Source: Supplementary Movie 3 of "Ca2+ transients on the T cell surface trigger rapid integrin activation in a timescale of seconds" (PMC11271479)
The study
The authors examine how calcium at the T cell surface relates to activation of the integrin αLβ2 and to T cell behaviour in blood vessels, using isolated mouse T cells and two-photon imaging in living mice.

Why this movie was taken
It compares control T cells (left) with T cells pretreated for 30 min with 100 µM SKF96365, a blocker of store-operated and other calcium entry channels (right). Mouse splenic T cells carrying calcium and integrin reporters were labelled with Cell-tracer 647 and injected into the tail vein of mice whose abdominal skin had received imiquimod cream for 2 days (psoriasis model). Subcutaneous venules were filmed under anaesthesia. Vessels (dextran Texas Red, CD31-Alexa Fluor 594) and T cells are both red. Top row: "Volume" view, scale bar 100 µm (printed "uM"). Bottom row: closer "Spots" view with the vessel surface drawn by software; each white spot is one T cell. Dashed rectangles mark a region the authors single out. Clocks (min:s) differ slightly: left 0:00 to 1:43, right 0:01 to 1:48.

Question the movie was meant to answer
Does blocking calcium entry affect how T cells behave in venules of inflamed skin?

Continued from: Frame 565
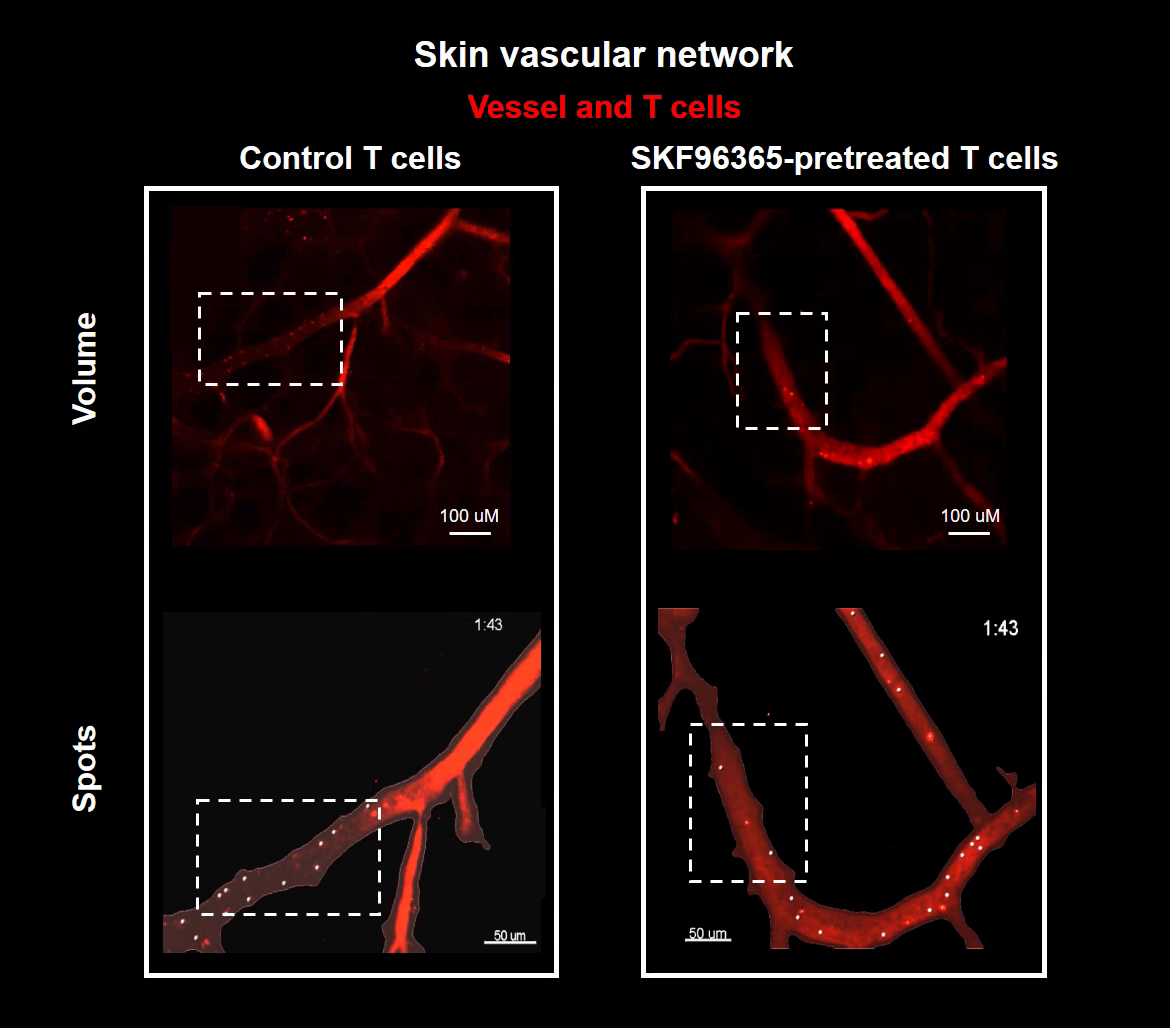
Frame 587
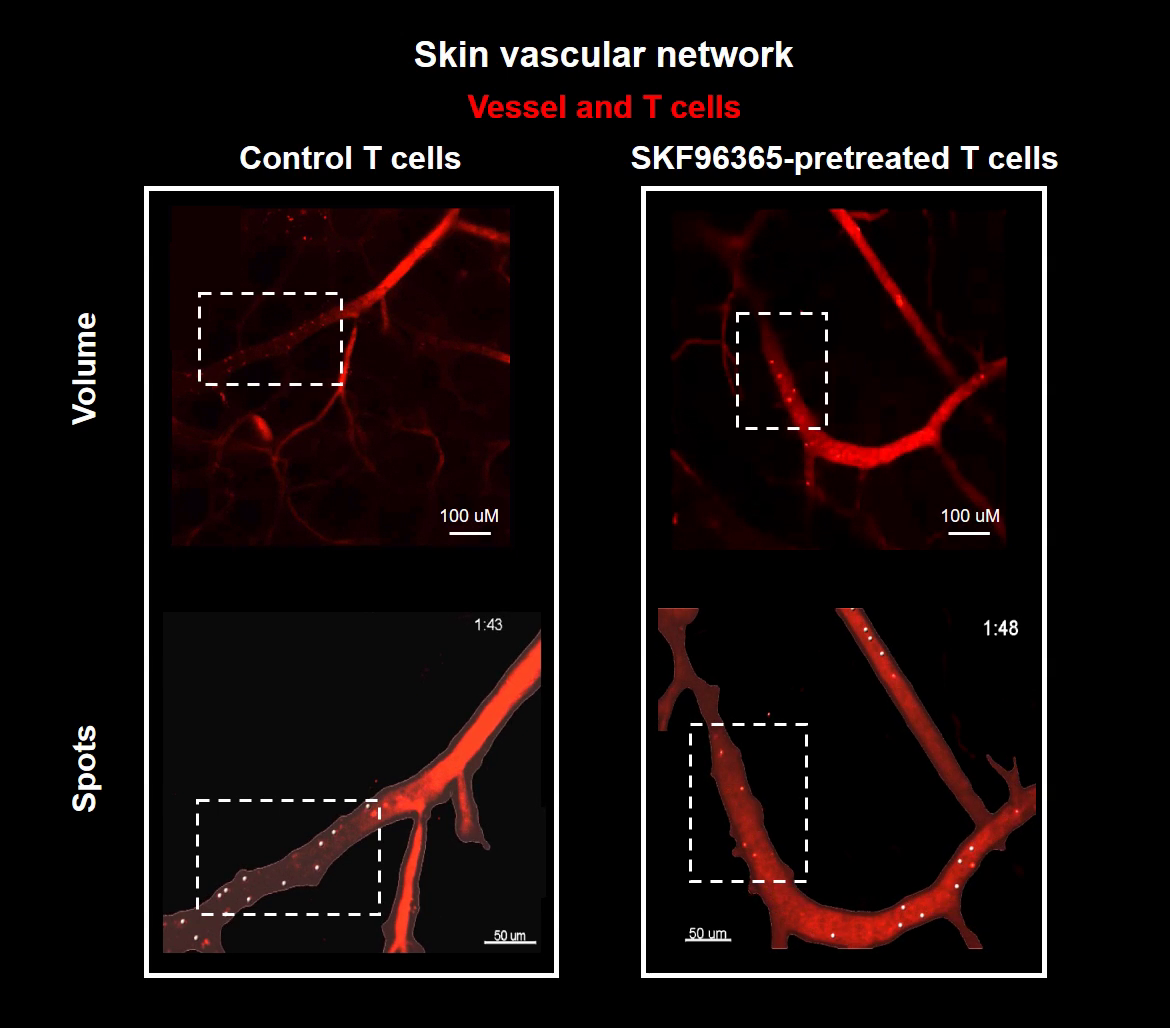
The control recording has ended and its picture is held at 1:43, so it adds no dwell time; the longest control arrest stays at about 103 s.

SKF96365-pretreated T cells run through one more cycle of arrival and clearance. The group on the sloping limb leaves as about ten marked cells line the bend at 1:44, which supports my reading of them as next arrivals. A new cluster reaches the fork at 1:45, the bend stays crowded to 1:47, then falls to about five marked cells within a second. The low box cell loses its marker at 1:47, but a dim body remains at its wall site to 1:48, so it has probably been arrested for about 107 s, the whole recording. By 1:48 no box cell is marked, yet several bodies remain there.

Overall, treated cells are delivered plentifully but few are held in the box, whereas the control box ends with about nine. Most of those nine brightened in place before being marked, so the movie shows more standing arrested cells rather than faster capture. Calcium entry plausibly helps stabilise αLβ2-dependent arrest without being required for it, but this is one venule each, flow and focus may differ, and the reporters are not shown.

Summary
T cells in inflamed venules must turn brief wall contacts into arrest, which in other work needs activated αLβ2 gripping ICAM-1. Control cells marked at 0:00 mostly left within seconds, but one held its site from 0:00 to 1:43 (103 s). Other control cells rolled past it from the vessel junction, at about 35 µm/s early and 15 µm/s late. Marked cells in the box rose from one at 0:24 to eight at 1:15, nine at 1:24 and nine at 1:43, and nearly all kept their sites. Most of these bodies were dimly visible and brightening in place for 20–50 s before being marked, so marking is not capture. The cell appearing abruptly just outside the box at 0:40 is the clearest new capture.

SKF96365-pretreated cells arrived in larger numbers and bursts, notably at 0:55–1:01, 1:09–1:12 and 1:42–1:47, moving from fork to bend to box at roughly 30 µm/s and clearing. A few arrested firmly: one low in the box for about 107 s, and one where the bend meets its side branch for nearly 100 s. No crossing of the vessel wall was resolved.

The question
Partly. The control box ends with about nine stationary cells (1:43), the treated box with one long-held cell amid heavy traffic (compare 1:00, 1:16, 1:48). This fits blockade reducing the number of arrested cells, without abolishing contact, rolling or firm arrest. It also fits other work in which blocking store-operated entry or lowering Orai1 impairs neutrophil arrest under flow (PMC3392659).

The movie cannot prove it. It shows one vessel network per condition, with different delivery and possibly different flow and focus. Spots miss visible bodies, including the held treated cell at 1:37, 1:39 and 1:48. αLβ2 state and calcium are not shown, and SKF96365 also blocks other calcium channels (PMC10266451), so the mechanism remains inferred.

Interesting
1. Arrested control cells brighten gradually where they sit, while fixed features outside the boxed segment do not brighten. The wall may be drifting into focus, or the cells may spread or take up dye. The box also loses about half its dextran signal in the first 5 s, the bright zone retreating against the direction cells roll, so washout by undyed blood is unlikely. The brightening is clear, its cause is not. Image full-depth stacks with a separate T cell channel and count arrivals, not spots.

2. Long-held cells show almost no crawling in either condition: the longest control cell shifts by about 3 µm in 103 s. In kidney glomeruli most adherent CD4 T cells are also stationary, and about 20% crawl at some 9 µm/min (PMC5821889), so short films may miss crawling. Moderately sure. Image for 10–30 min, then give αLβ2- or ICAM-1-blocking antibody.

3. Treated cells arrive in bursts, some as large bright bodies. Uneven delivery or aggregation, perhaps drug-related, could alter wall contact. The bursts are clear; aggregation is a guess. Check suspensions before injection, and co-inject differently labelled control and treated cells into one mouse, which would also equalise flow.

